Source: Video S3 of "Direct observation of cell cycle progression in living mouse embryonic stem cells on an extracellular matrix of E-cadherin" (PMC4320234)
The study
The authors derive mouse embryonic stem cells from Fucci2 knock-in mice and culture them on glass coated with E-cad-Fc, a recombinant E-cadherin-IgG Fc fusion protein, so that individual cells can be followed by time-lapse imaging.

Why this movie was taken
It follows cells on E-cad-Fc given activin A and bFGF, a treatment meant to induce endoderm-like differentiation; the differentiation media lack LIF. Single panel: fluorescence over grey DIC. Green is mVenus-hGem(1/110), which marks nuclei in S/G2/M; the other reporter, mCherry-hCdt1(30/120), marks nuclei in G1 and is called red in the paper, presumably the magenta here. Images every 30 min for 115 h on an LCV110 microscope. The printed stamp reads day then hours:minutes (04 16:28 to 09 11:26); whether the day is a culture day or a calendar date is not stated. Scale bar 10 µm.

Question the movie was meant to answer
How do cell-cycle reporter signals, cell shape and size, and division behave over time in individual cells under differentiation conditions?

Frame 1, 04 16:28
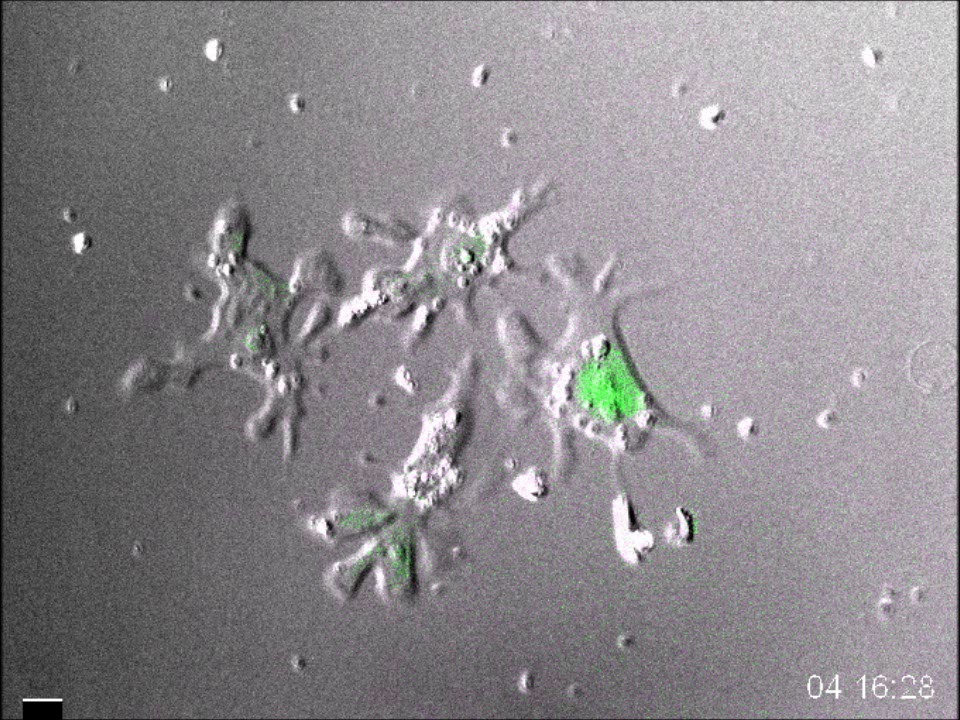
These mouse embryonic stem cells grip a glass surface coated with E-cad-Fc, so their own E-cadherin binds the substrate as it would a neighbour. On this coating ES cells typically stay scattered and many-armed instead of piling into domed colonies (PMC1762325), which lets single nuclei be followed. The Fucci2 reporters read out regulated proteolysis: from late mitosis through G1, APC/C-Cdh1 destroys the geminin fragment while the Cdt1 fragment accumulates; after S-phase entry SCF-Skp2 removes the Cdt1 fragment and geminin builds up until division. Pluripotent ES cells normally have a very short G1, and differentiation generally lengthens it. Activin A with bFGF, without LIF, should push cells toward an endoderm-like fate, and the movie asks how cycle, shape and division change along the way.

The cells are already flattened and send out many arms, some seeming to touch, so they adhere and spread as individuals or loose groups. One holds strong mVenus-hGem in a nucleus roughly 15–20 µm across, placing it in S/G2/M; its spread shape argues against mitosis. The others show only faint mVenus-hGem, perhaps early S phase, although APC/C is partly suppressed in pluripotent mouse cells and geminin can persist into G1 (PMC3083515). No nucleus shows clear mCherry-hCdt1. Refractile granules crowd several cells, probably vesicles or blebs, possibly a sign of stress.

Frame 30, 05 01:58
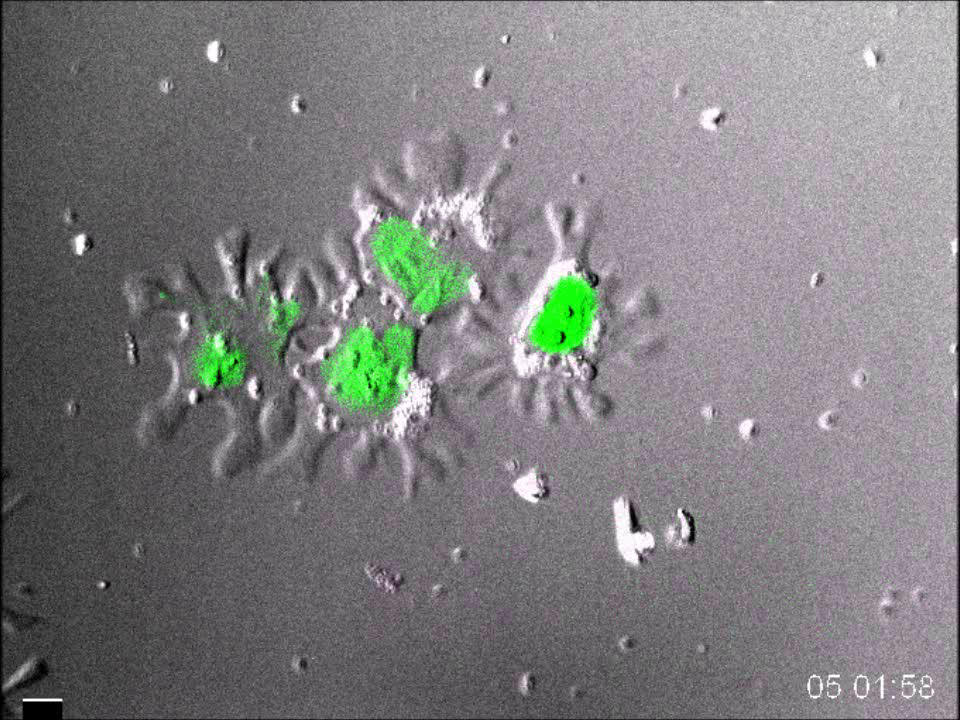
All four cells are moving deeper into S/G2, and none visibly divides over these 9.5 hours. The three that began dim build up mVenus-hGem gradually, supporting the earlier guess of early S phase: with APC/C-Cdh1 off, newly made geminin fragment escapes destruction. The cell that began bright grows brighter still, with dark spots that are probably nucleoli excluding the reporter. Its sustained signal means it has been in S/G2 throughout, a long stay for an ES cell, whose whole cycle often takes about half a day. This could reflect slowing or arrest. mCherry-hCdt1 remains undetectable.

The cells also draw together, the lowest one travelling some 45 µm, as they swap a few long arms for fringes of lobes around the cell body. Contact between protrusions, probably through E-cadherin, may help pull them in. The leftmost cell's signal splits into two patches, but it looked similarly divided earlier, so a lobed or folded nucleus is likelier than division, which should have cleared mVenus-hGem.

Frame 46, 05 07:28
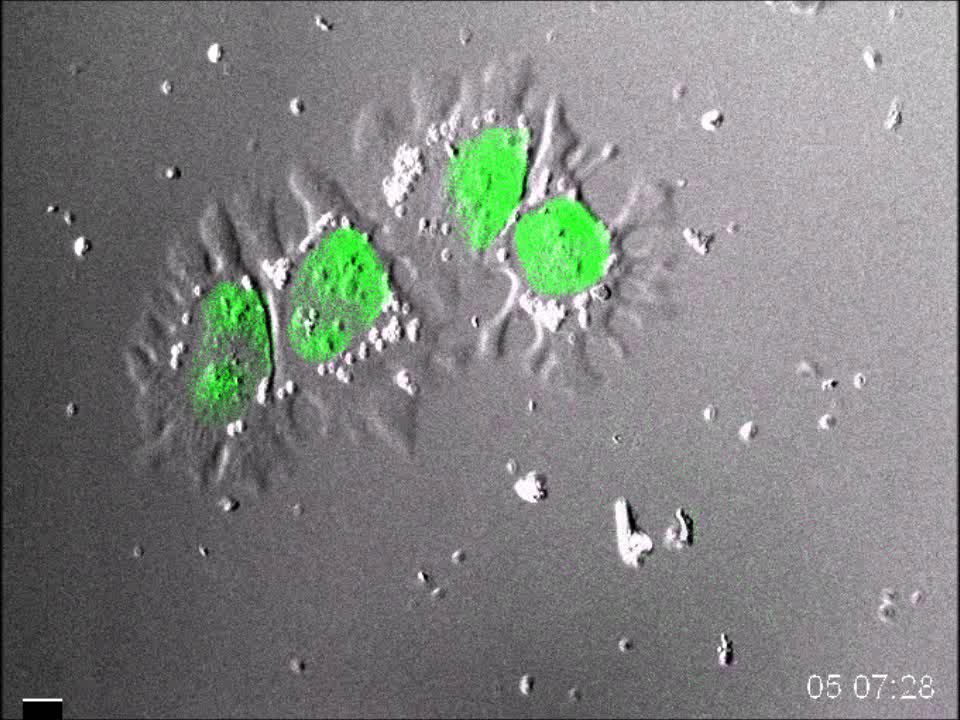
All four cells stay in S/G2 and keep rearranging their contacts instead of dividing. The three dimmer nuclei gain mVenus-hGem, so geminin fragment is still being made faster than it is destroyed. The originally bright cell has now held its signal for 15 hours, strengthening the case for a slow or stalled G2. Its nucleus widens to about 24 µm as the cell spreads; flattening probably explains much of this, though extra DNA content cannot be excluded.

The leftmost nucleus is pulled into a dumbbell about an hour before this frame, then relaxes into one oval without losing reporter. That supports a deformable, lobed nucleus, probably strained by opposing protrusions, over division.

The cells now sit as two pairs with sharp borders. The upper cell briefly abutted its left neighbour, then moved nearly 20 µm in the last hour to press against the right-hand cell, so these contacts, presumably E-cadherin-based, are reversible.

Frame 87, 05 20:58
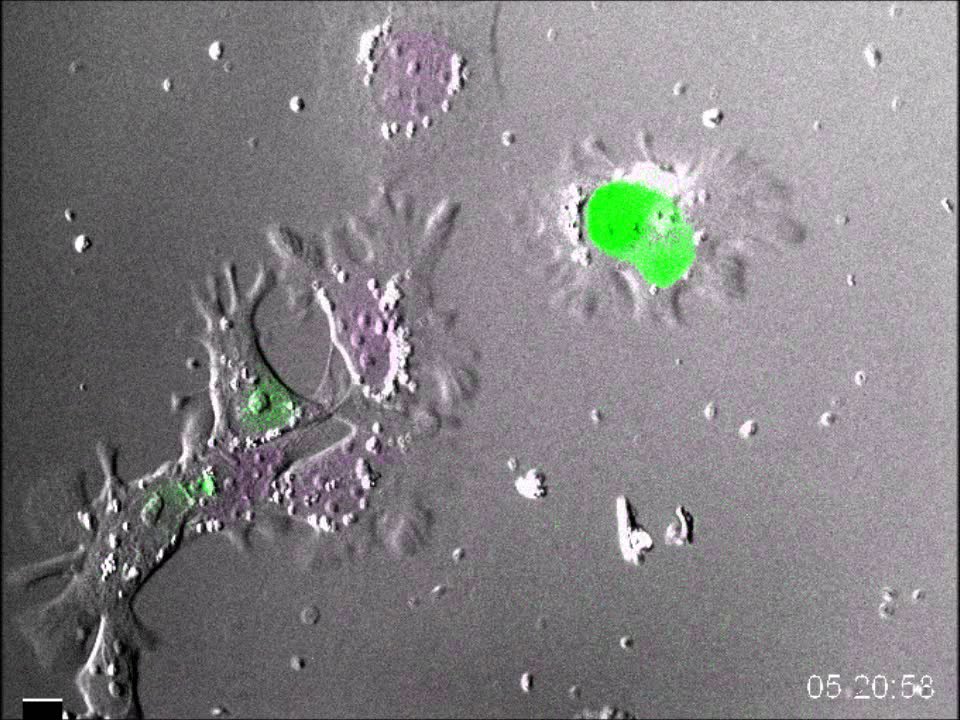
Three of the four original cells divide, so my earlier suspicion of a general stall now looks wrong: their G2 was long but not blocked. Each pulls in its arms and rounds up with mVenus-hGem filling the cell body, as expected once the nuclear envelope opens. By the next image two bodies without reporter lie in its place, fitting APC/C destroying geminin: the leftmost between 08:58 and 09:28, the middle between 12:28 and 12:58, the upper between 13:58 and 14:28. The last two pairs are still joined by a thin bridge, presumably finishing cytokinesis.

The spreading daughters then gain faint mCherry-hCdt1, the first clear G1 signal. None that I can follow regains mVenus-hGem, giving the earliest roughly 11 hours in G1; in this paper's proliferation movie on the same coating, daughters begin to regain it about 4–6 hours after dividing. Differentiation is probably lengthening G1, though stress could too.

The right-hand cell stays behind, holding strong mVenus-hGem for 28 hours so far, with a refractile body stuck to it since about 09:58. Its nucleus is bent into two lobes but undivided, suggesting G2 arrest.

Smaller, more motile cells, some weakly mVenus-positive, have apparently migrated in and joined the daughters through thin bridges. One daughter seems to leave the field beneath one of them.

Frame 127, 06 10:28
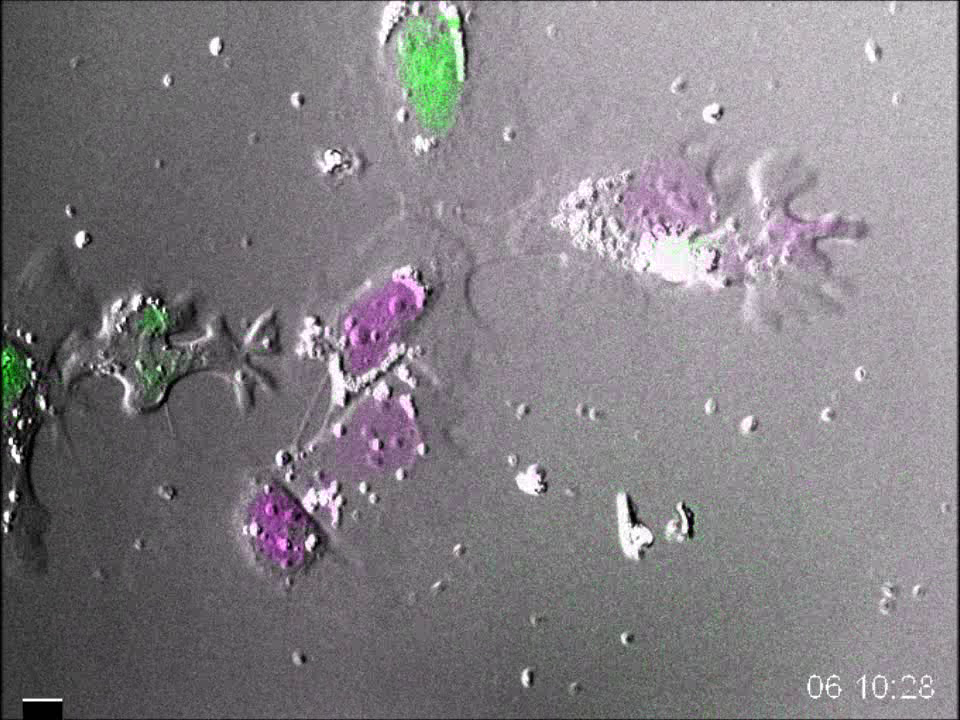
The long-delayed right-hand cell finally divides, so my suspicion of a permanent G2 arrest was wrong. Its nucleus distorts into two, then three, bright lobes. At 03:58 the cell has withdrawn its protrusions and rounded up with mVenus-hGem at full strength, and it is still round at 04:28, some 36 hours after the movie began. By 04:58 the reporter is gone and the cell has split into two lumps, which spread by 05:58 into a broad daughter and a smaller fan-shaped one. Both later show mCherry-hCdt1, so APC/C switched on at a real mitotic exit. The refractile body that stuck to the mother the day before lies between the daughters, which stay linked. The distorted nucleus and unequal daughters leave room for uneven chromosome segregation, but chromosomes are not seen.

The uppermost cell does the reverse: its mCherry-hCdt1 fades, then mVenus-hGem appears by 01:28 and climbs, so it has entered S phase after a G1 of probably about half a day. Its three neighbours instead accumulate mCherry-hCdt1, as expected if SCF-Skp2 stays off. They add 13 hours to an already long G1, consistent with differentiation, quiescence or stress. The motile mVenus-positive cells keep making and breaking contacts, then withdraw.

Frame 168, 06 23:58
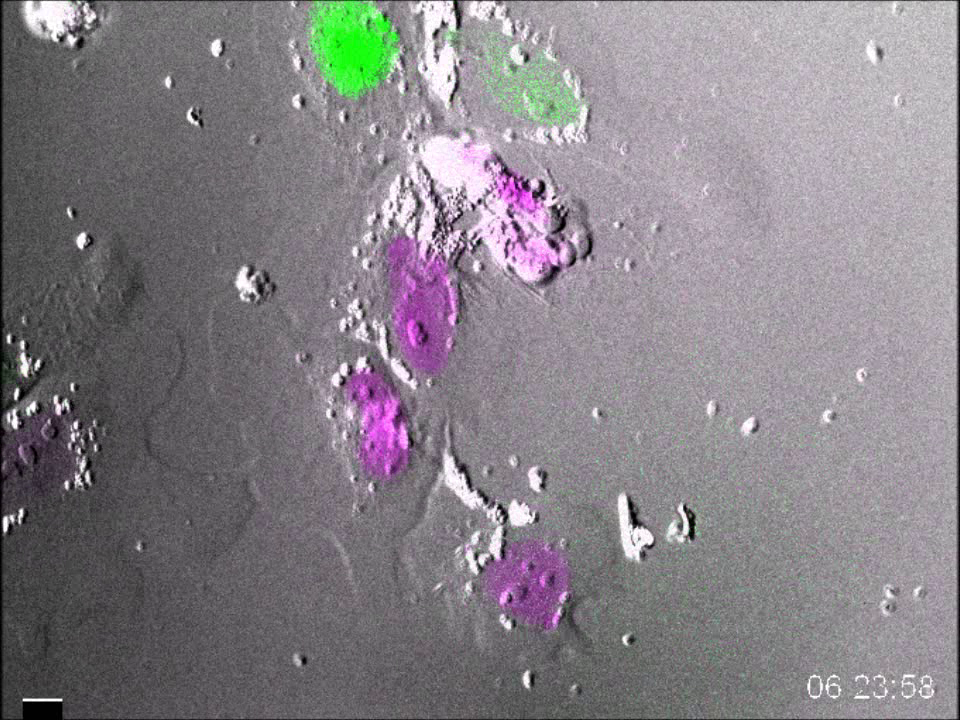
The right-hand cell's two daughters, both carrying mCherry-hCdt1, fail to settle in G1. One has a broad, flat nucleus and the other a small compact one; they stay joined by the granular refractile body and move together toward the uppermost cell. The small daughter stretches to a thin crescent, then retracts into a bulb by 19:28 and blebs from about 20:28. The flat daughter stays spread until 22:58, then pulls in within about half an hour, leaving two blebbed lumps of concentrated mCherry-hCdt1 with fine retraction fibres nearby. Since G1 reporter persists, this rounding is not mitosis; it is probably detachment or death, perhaps after faulty chromosome segregation.

The uppermost cell keeps accumulating mVenus-hGem, now over 22 hours, then moves off nearly 40 µm without dividing, while a dimmer mVenus-positive cell enters beside it.

The three older G1 cells remain mCherry-positive, roughly 35–38 hours after losing mVenus-hGem, so differentiation or quiescence looks likelier than a merely slow G1. They still migrate, the lowest travelling about 50 µm, so they are not inert.

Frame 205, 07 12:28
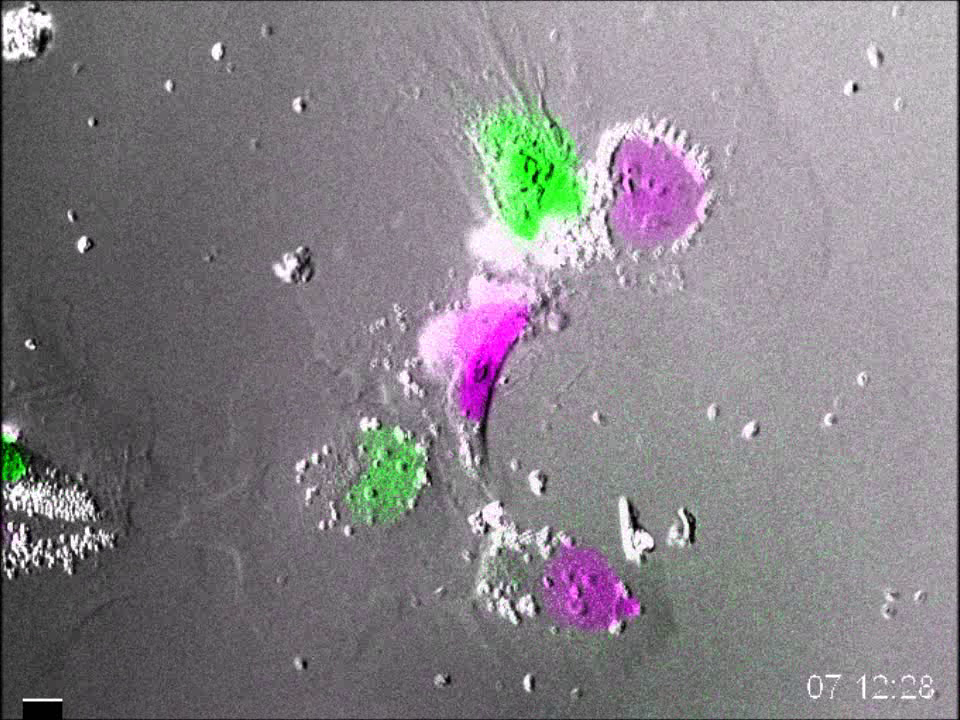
The cells show that their long G1 is reversible, so my earlier lean toward quiescence or terminal differentiation was too strong. The lower-left G1 cell loses mCherry-hCdt1 progressively from about 03:28 until none is detectable at 04:58, then accumulates mVenus-hGem from about 05:28: it has entered S phase, as expected once SCF-Skp2 acts and APC/C is off, after roughly 40–44 hours. The lowest cell remains in G1.

The upper-right cell goes the other way. Its weak mVenus-hGem shrinks at 02:28 and is gone by 02:58, and mCherry-hCdt1 is clear by 03:28. It keeps one broad nucleus, is never seen rounded, and no sister appears, so it may have skipped mitosis, although a brief division or replacement by a neighbour could be missed.

The uppermost cell has now held mVenus-hGem for about 35 hours. It crawls some 50 µm back toward the group, much of it between 06:28 and 08:28, trailing retraction fibres, so its delayed division does not stop migration.

The blebbed mCherry-positive mass presses onto the middle G1 cell until their signals overlap. This could be crowding or engulfment; the final crescent, bordered by a taut concave edge, suggests tension between adhesions.

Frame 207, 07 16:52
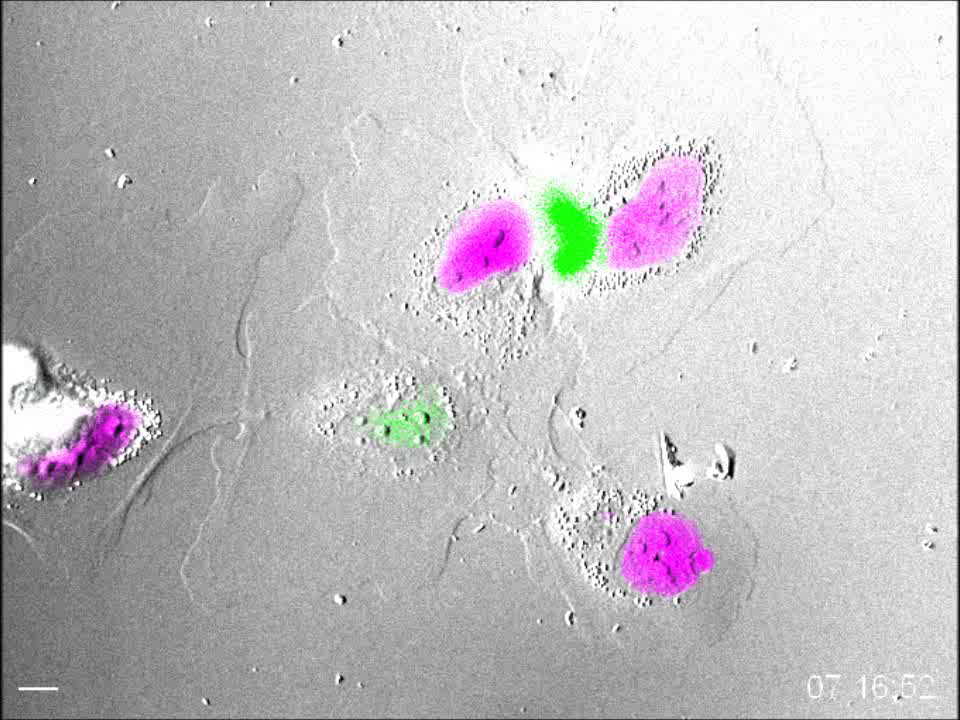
The cells keep their mixed cell-cycle states across a gap of more than four hours. Much of the loose debris is gone when imaging resumes, probably after a medium change. Because contrast also changed, reporter brightness cannot be compared.

The middle G1 cell relaxes from its strained crescent to a smooth, mCherry-hCdt1-positive oval with clear nucleoli. The blebbed mass is no longer distinct, so it was probably loosely attached and washed away, though engulfment remains possible. The uppermost cell, at about 39 hours of mVenus-hGem, now lies compactly between two G1 cells. Its indented reporter area is less than half as large as before the gap and has blurred edges, which suggests squeezing, partial rounding or condensation, but it has not visibly divided. The lower-left cell remains in S/G2.

At the left edge, an mCherry-positive nucleus now lies beside a thick mass. An mCherry-positive cell had sat there next to the mVenus-positive one since late the previous evening, so it is probably that neighbour; what became of its mVenus-positive partner is unclear.

Faint margins far from the nuclei probably mark very thin lamellae, so these cells are broadly spread, consistent with differentiation but not proof of endoderm.

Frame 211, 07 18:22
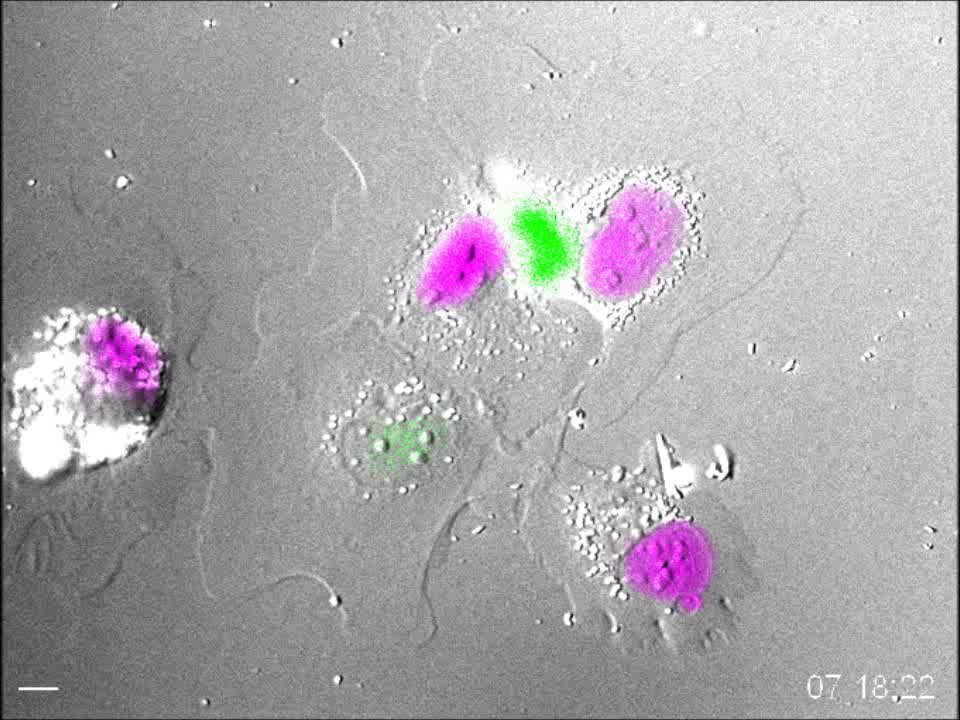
The cells change position and shape but not cell-cycle state: no reporter switches and no division is visible. The G1 cell at the left edge moves most. Its mCherry-hCdt1 nucleus first shortens from a crescent into an oval within half an hour, then swings around the thick mass, ending some 25 µm away. The mass stays with it inside a rounded, shared-looking border, so it is probably attached or partly engulfed, perhaps dead cell material; loading by the mass may have been bending the nucleus.

The uppermost cell, now about 40 hours in S/G2, shifts 6–8 µm together with its two G1 neighbours, suggesting they are mechanically coupled. Its nucleus remains compressed and undivided.

The lowest G1 cell ruffles its lamella away from its granules, while a small mCherry-positive bud shifts around its nuclear rim. This is probably a nuclear bleb or micronucleus; a micronucleus would hint at faulty segregation. Granules look coarser everywhere, but altered focus could explain that.

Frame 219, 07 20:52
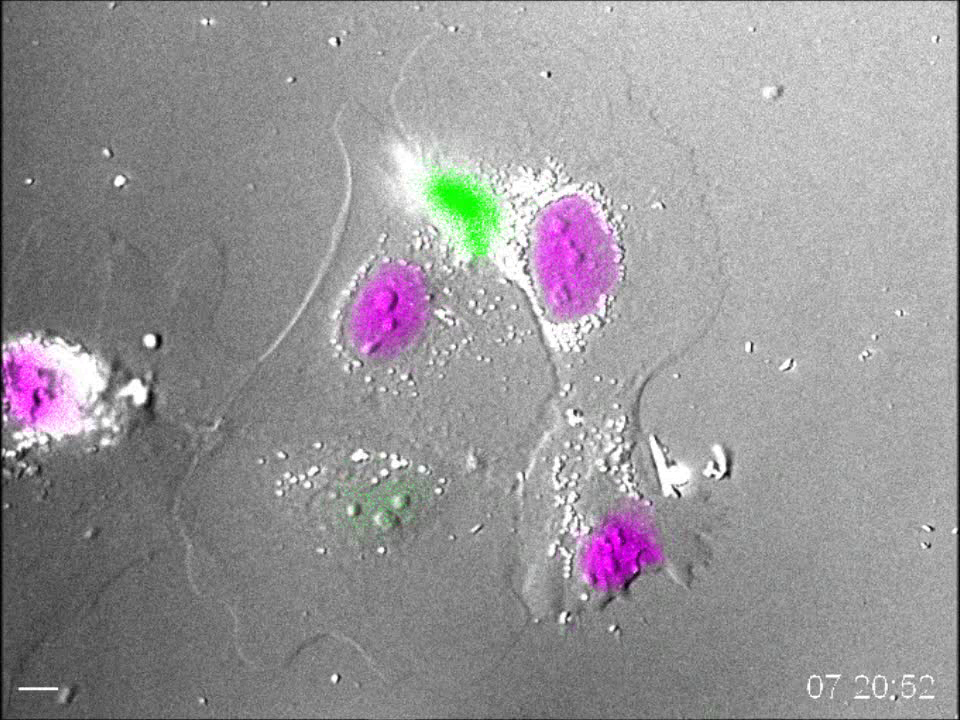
The cells migrate substantially without switching reporter or visibly dividing, so motility continues through both prolonged G1 and S/G2. The uppermost cell, now about 43 hours in mVenus-hGem, travels some 20 µm alongside its right-hand G1 neighbour, supporting mechanical coupling. The middle G1 cell instead parts from it, and its nucleus rounds from a narrow oval, as expected if squeezing was reversible.

The lowest G1 cell ruffles, peaking near 19:52, then draws into a stalk with granules reaching toward the right-hand G1 cell. Its nucleus becomes crumpled, probably because adhesion and flattening tension are uneven; the small mCherry-hCdt1 bud is no longer distinct, leaving bleb versus micronucleus unresolved.

The left-edge cell moves away with its granular material increasingly trailing as a ragged tail, favouring attachment over full engulfment. Meanwhile the thin margin between it and the group, wavy at first, straightens into a ridge by 20:22, probably lamellae meeting or overlapping under tension, perhaps through E-cadherin.

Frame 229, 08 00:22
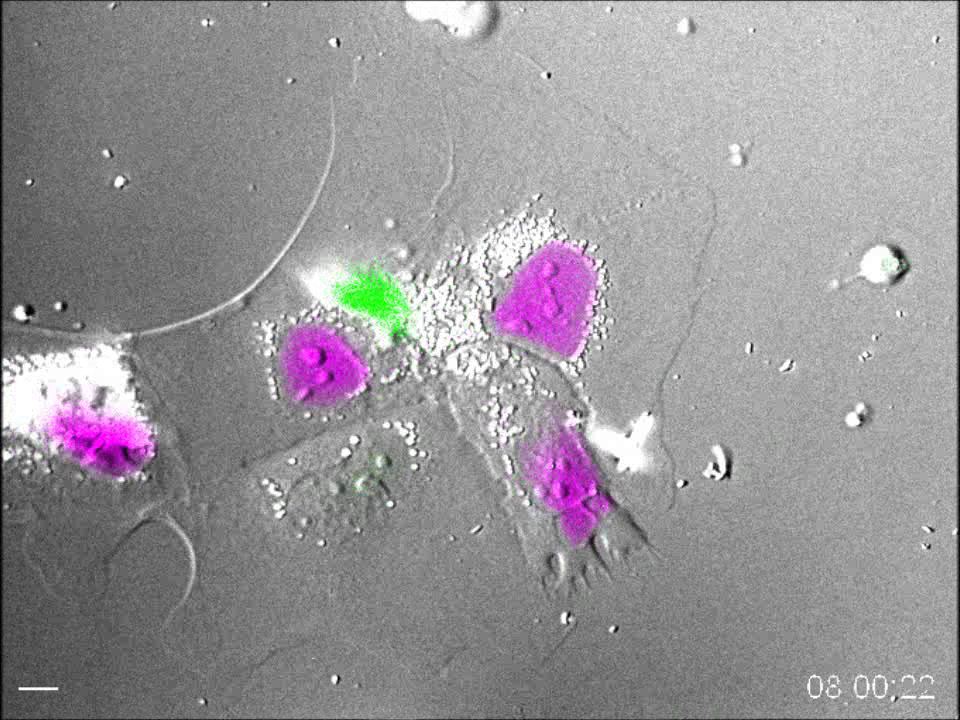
The cells pull together into a tighter cluster, with no clear cell-cycle transition or division. The left-edge cell reverses its retreat and moves about 20 µm inward. As it does, the thin ridge curves toward it and by 23:22 meets its upper corner as a smooth concave arc. That shape is expected of a lamellar edge held between two adhesions, probably by contractile actomyosin, with E-cadherin perhaps joining the margins.

The uppermost cell, now at about 46 hours of mVenus-hGem, travels some 30 µm away from its right-hand G1 neighbour and nestles against the middle one, so my inferred coupling with the right-hand cell was temporary at most.

Nuclei register the pulling: the right-hand G1 nucleus turns from oval to angular, while the lowest cell, advancing about 20 µm with ribbed, retracting trailing edges, develops distinct rear lobes carrying mCherry-hCdt1. These favour nuclear blebbing over a separate micronucleus. The lower-left cell's mVenus-hGem is weaker at the end, but too faint throughout to call APC/C activation.

